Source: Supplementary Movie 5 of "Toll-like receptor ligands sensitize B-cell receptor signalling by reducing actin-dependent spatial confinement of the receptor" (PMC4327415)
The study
The authors track single B-cell antigen receptors (BCRs) on primary mouse splenic B cells, and test how Toll-like receptor ligands and the actin cytoskeleton affect receptor motion and signalling.

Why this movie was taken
It belongs to the latrunculin experiments. B cells were cultured overnight with the survival cytokine BAFF plus LPS, then treated with 1 µM latrunculin B for 3 min to partially disrupt actin; the drug is inferred from the text, as the frames carry no labels. Single IgM-containing BCRs carry anti-IgM Fab fragments and red (655 nm) quantum dots, seen here as pale spots on dark grey; quantum dots can blink. Cells sit on a non-stimulatory anti-MHCII-coated coverslip and the surface facing it is imaged. Left: apparently the raw recording; right: the same field with coloured track marks added. In the paper's figures cyan means free and red means confined trajectories; blue is used here and probably means confined, but this is not stated. Such videos were recorded at 33 frames per second for about 10 s. No clock or scale bar is visible.

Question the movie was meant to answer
How do individual BCRs move on LPS-cultured B cells when actin is disrupted?

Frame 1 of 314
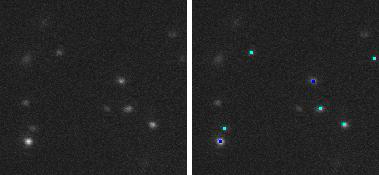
These B cells carry thousands of IgM antigen receptors in the plasma membrane, each a membrane immunoglobulin paired with the signalling chains Igα and Igβ. Just beneath lies the cortical actin network, which in other work on B cells acts with its membrane-linked proteins as a set of fences: receptors diffuse quickly inside a compartment but cross its borders less often. That restraint is thought to limit encounters between BCRs, their co-receptors and kinases, and so to set how readily a cell signals. LPS acts through TLR4, and the study asks whether such signals change this restraint; here latrunculin B, which sequesters actin monomers, should have partly dismantled the network in BAFF- and LPS-cultured cells.

At this moment only a sparse sample of receptors is visible, about a dozen quantum-dot spots well separated over unlabelled membrane, so individual BCRs can be followed. Five tracked receptors bear the mark for free motion and two a mark that probably means confined, suggesting that both behaviours persist with the drug. Those classes presumably come from whole trajectories, since one frame shows no movement. Faint, diffuse spots may be receptors on membrane curving out of focus, and a brighter one may be several dots together; neither is evidence of clustering.

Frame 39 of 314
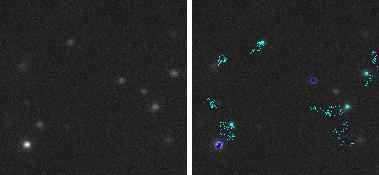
Over roughly 1.2 s, the free-marked IgM receptors wander by Brownian-like diffusion. The one right of centre doubles back and then drifts several spot widths, as expected if the latrunculin-weakened cortex offers few closed fences. Without an untreated cell here, that cause remains an inference. The uppermost free receptor travels early, then lingers, which could be a brief corral or chance.

The central confined receptor hardly moves while its neighbours roam, so whole-cell drift cannot explain their motion. It is probably held by residual actin or another membrane complex, though a dot stuck to the glass would look similar. The lower-left confined receptor shifts about a spot width early, then stays local, which argues against it being simply stuck.

A free receptor comes close beside that one, then moves away, so this encounter produced no lasting pairing. Several tracks stop as their dots fade, probably through blinking or leaving focus rather than receptor loss.

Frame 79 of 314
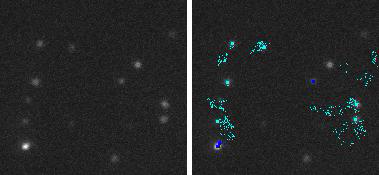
Free IgM receptors now move unevenly, alternating between exploring and lingering. Over about 1.2 s, the right-of-centre receptor that had drifted so far stays within a patch only a few spot widths across. This tempers my earlier reading that it met few closed fences: remaining cortical actin or a transient partner may be slowing it, although a random walk can double back like this by chance. Another free receptor below it wanders locally while drifting toward it, but the two stay separate.

On the left, two free receptors come within about a spot width of each other, then part. That fits a chance encounter without stable binding, as expected when monovalent Fab labels receptors without crosslinking them.

The central confined receptor nearly vanishes, then reappears in place, which suggests one blinking quantum dot on an immobile receptor, though attachment to the glass remains possible. The lower-left confined receptor jiggles by about a spot width, so tethering or a small corral persists despite the drug.

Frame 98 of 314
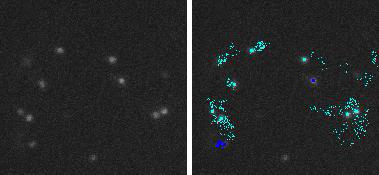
In just over half a second, free IgM receptors right of centre meet and part repeatedly. Two merge into one brighter spot, then separate by several spot widths within about 0.1 s. A third receptor then enters from the edge of the field and overlaps one of them, and the single spot left there comes side by side with the remaining receptor. Overlap at this resolution does not prove contact, and after the three-way encounter it is uncertain which receptor returned, but nothing here suggests durable binding. Repeated encounters are expected of diffusing receptors; a shared compartment of remaining cortex could make them more frequent, though that is a guess.

Another free receptor passes above the central confined one, fading and then reappearing farther along. The confined receptor brightens in place, so whatever holds it acts locally and does not stop nearby traffic.

The lower-left confined receptor dims sharply, and two faint spots briefly appear there. Its earlier brightness may therefore reflect more than one quantum dot, so its apparent jiggling could partly come from blinking or mistaken linking rather than motion inside a corral.

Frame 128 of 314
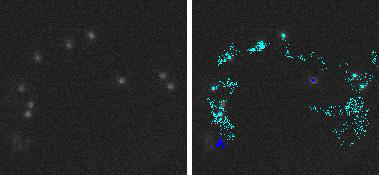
Free IgM receptors switch from lingering to travelling over these 0.9 s. On the left, one stays within a small patch for about half the interval, then leaves it in roughly 0.15 s and keeps moving away. That would fit a hop through a gap in weakened cortical actin, although ordinary Brownian motion also produces such runs. The receptor above the central confined one travels, pauses for about 0.3 s, then moves off on a new heading, and the one beyond it returns to a patch it explored earlier.

The right-hand pair separates: one receptor moves toward a different reappearing receptor while the other's dot disappears. The lower of the left-hand groups behaves differently: two free receptors sit about a spot width apart for about 0.4 s, both scarcely moving, then overlap and part twice. That is longer company than a passing collision, so a shared pocket of membrane or a brief association is possible, but one finally moves off, which argues against durable binding.

The central confined receptor dims and recovers in place. The lower-left one flickers repeatedly at nearly the same position. A faint out-of-focus glow about a spot width away persists even while its sharp dot is lit, so when only the glow remains at the end the dot has probably gone dark, and the glow is probably another receptor.

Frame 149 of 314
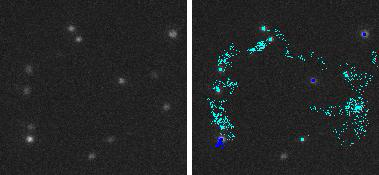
Free IgM receptors keep exploring new membrane over these 0.6 s, so long lingering does not mean permanent confinement. The free receptor nearest the top one leaves the compact patch it had long occupied, passes within about a spot width of the top receptor, and separates from it. At right, the two side-by-side receptors part: within about 0.2 s one returns to the densely explored area below and lingers there. The return could reflect a corral of residual actin or just a random walk.

The lower-left confined receptor shines again, sharp and bright, at the edge of its patch and hardly moves, as expected if its dot had only gone dark. A confined-marked receptor lights up at upper right and stays put for about 0.3 s. A faint dot flickered at this same place during the first 2.5 s, so the receptor was probably there all along, dark or out of focus. Its stillness suggests that restraint persists despite latrunculin, though adhesion to the glass would look the same.

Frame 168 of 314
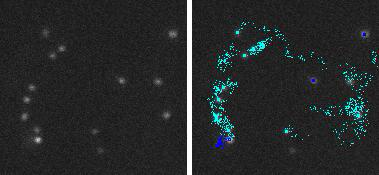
Free IgM receptors keep mixing local wandering with longer runs over these 0.6 s. The top receptor travels about three spot widths over fresh membrane, so nothing corrals it on this timescale. Two receptors now occupy the compact patch it passed, after a second dot appears there and moves out of its far end. Dense marks in that patch may therefore combine several receptors, which weakens my reading of it as one lingering molecule.

On the left, two free receptors overlap twice within about 0.3 s and then separate, again without lasting association. Lower down, a free receptor swings so close to the confined-marked one that their spots overlap, then sits about a spot width from it to the end of the interval. The confined-marked receptor meanwhile shifts about a spot width, beyond its earlier patch. This argues against glass adhesion and suggests a slowly moving or leaky tether, unless the tracker exchanged identities during the encounter.

The central and upper-right confined receptors vary in brightness but stay put, so restraint, or adhesion to the glass, persists beside mobile neighbours.

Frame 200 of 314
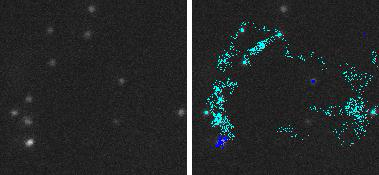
Several free IgM receptors leave the areas they had lingered in and spread over new membrane within about a second, so with the drug present many zones hold receptors only briefly. Of the two receptors from the compact upper patch, one stays near its lower end, while the other starts slowly, then travels about two spot widths the opposite way in the last third of a second. At right, a receptor probably moves from the dense area to fresh membrane beyond it, and on the left another appears outside the crowded tracks. A receptor carrying no track mark moves about four spot widths from the lower part of the field toward the sparsely marked centre, although it passes close to another and could be confused with it. Marks therefore miss some traffic. Gaps in weakened cortex could permit these moves, but so could plain diffusion.

The lower-left confined receptor stays at the edge of its patch, then returns inside it. I called its tether leaky; a corral about two spot widths across, or an elastic link, now fits better. A neighbouring dot vanishes during the return, so swapped identities remain possible.

The central confined receptor blinks and recovers in place. The upper-right one fades without moving, which says nothing about release.

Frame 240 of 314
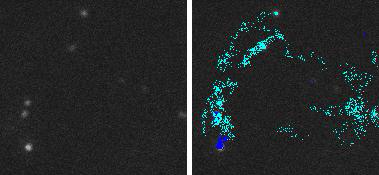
Free IgM receptors split into travellers and stay-at-homes over these 1.2 s. The uppermost lingers, then runs about four spot widths onto fresh membrane, mostly in the middle 0.6 s. The two in the elongated upper patch, which I had going opposite ways, turn back toward each other; only one faint dot remains between them at the end. Their repeated use of one strip hints at a corridor left by residual actin, but chance could do this.

At far left, a free receptor doubles back, then moves about two spot widths along the outside of the crowded tracks before its dot vanishes. Inside those tracks, two free-marked receptors each keep to a patch about one spot width across throughout, no wider than the lower-left confined receptor's range. A confined mark briefly appears over one of them. The marks may therefore understate restraint here.

The lower-left confined receptor crosses its patch down, up and down again, staying bright; a dim dot comes within little more than a spot width only in the last 0.2 s. That strengthens the corral or elastic-link reading and makes swapped identities unlikely here. The central receptor still blinks in place.

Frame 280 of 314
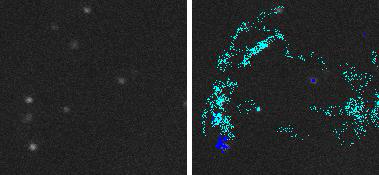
Restraint and mobility still coexist, but the restraint looks local. I suggested a corridor for the elongated upper strip; one of its two receptors now leaves sideways in about 0.4 s, joins the path the uppermost receptor had taken, and continues along it. Any corridor is therefore leaky at best, as gaps in latrunculin-weakened cortex or plain diffusion would allow. The other receptor runs down and back within the strip.

A free receptor that has just become visible inside the left-hand tracks steps toward them, doubles back and travels about three spot widths over fresh membrane. This area is therefore accessible, and its emptiness probably reflected sparse labelling. One of the stay-at-home free-marked receptors makes a single excursion of about a spot width and comes back, as in a loose corral.

The lower-left confined receptor shifts sideways by over a spot width in about 0.2 s, to about the same side limit as before, so the corral or tether estimate of about two spot widths still holds. For about 0.3 s its sharp dot gives way to a dimmer, blurrier spot just below, perhaps an out-of-focus neighbour showing while the dot is dark, and then returns. The upper-right receptor shines again for most of the interval at its old position, so its earlier fade was not release. Adhesion to glass remains possible.

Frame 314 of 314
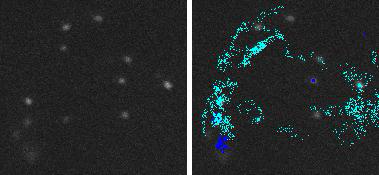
Many visible IgM receptors remain mobile through this last second, while restrained ones stay local. At right, a receptor lingers for about 0.4 s beside the dense area, then probably crosses about two spot widths to the upper patch in roughly 0.25 s. Other dots there make its identity uncertain, but the patches seem connected rather than sealed. The uppermost receptor moves onto fresh membrane, whereas one in the elongated strip only shuttles within it, so lingering and exploration still coexist.

The central confined receptor dims at least three times and recovers in the same place as another passes nearby, leaving firm tethering and glass adhesion unresolved. The lower-left receptor's sharp spot gives way to a diffuse glow just outside its patch. The glow matches the position of the blurred spot seen while that dot was briefly dark earlier, so a dark dot beside an out-of-focus neighbour is the likelier reading, and it does not show escape.

Overall, this movie shows much free motion with local restraint after latrunculin, and some of the restraint is in free-marked receptors: two on the left held to patches one to two spot widths across for over 3.5 s, less ground than a random walk with their step size would cover. Attributing the freedom to actin loss requires untreated cells.

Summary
IgM BCRs diffuse in the B-cell plasma membrane, while the cortical actin beneath it, in other work, contains them like a set of fences (PMC4741298). Latrunculin B sequesters actin monomers and should weaken those fences. Over about 9.5 s, most tracked receptors stayed mobile, alternating between lingering and travelling. One right-hand receptor wandered widely by 1.2 s, then lingered until about 2.4 s. Right-hand receptors, three in all, overlapped and parted between 2.4 and 2.9 s. On the left, two sat side by side for about 0.4 s from 3.0 s before parting. No encounter lasted, as expected for monovalently labelled receptors. Receptors left long-occupied patches around 3.9–4.5 s and 5.1–6.0 s, and the uppermost crossed fresh membrane by 7.2 s. Restraint persisted locally: the central receptor stayed in place throughout, the lower-left one moved within a small patch, shifting at about 5 s and crossing it repeatedly by 7.2 s, and two free-marked receptors on the left were just as local for over 3.5 s. The lower-left one's sharp spot was gone by the end, but blinking or focus loss could explain that. Fading dots do not show receptor loss.

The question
Partly answered. With actin presumably disrupted, most tracked BCRs explore the membrane, pausing and running, while a few remain restrained. Frames 98, 149 and 240 show tracks spreading over new membrane, while the central receptor holds its position from frame 1 to frame 314. The movie alone cannot show that latrunculin increased mobility, because it has no untreated cell. The study's companion movies help: over 0.24 s the typical (median) track moves about 1.3 times the half-maximum width of a spot here, about 0.6 in the LPS-cultured cell shown without this drug, and about 0.13 in the cell cultured in BAFF alone. That order is what weakened actin confinement would predict, but it compares single fields and assumes that spot size sets the scale. The confined mark's meaning is inferred; its dominance in the BAFF movie, described as mostly confined, supports it. Blinking, merging spots and possible adhesion to the glass blur individual classifications.

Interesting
First, two kinds of restraint may coexist: the central receptor is nearly fixed, while the lower-left one and two free-marked receptors on the left roam patches one to two spot widths across, less than random walks with their step sizes would cover. This could mean firm anchoring versus corrals or elastic tethers. I am moderately sure that the motions differ, but unsure why. Dual-colour tracking with labelled F-actin, plus dots on bare glass as a control, would test this.

Second, receptors repeatedly used an elongated upper strip (frames 149–314), although one left sideways by about 8.5 s. Residual actin or a membrane fold could make a leaky corridor; chance is possible, so confidence is low. Simulated random walks and simultaneous actin and membrane imaging would help.

Third, free tracks lie mostly in an arc around a sparsely marked centre, but that gap is partly one of tracking: an unmarked dot moved from the lower field well into it around 5–7 s, and a marked one entered late. The centre is therefore accessible, and sparse labelling, incomplete tracking or cell geometry could explain the arc. Confidence is moderate for access and low for the cause; a membrane dye, interference reflection imaging and denser labelling would distinguish these.

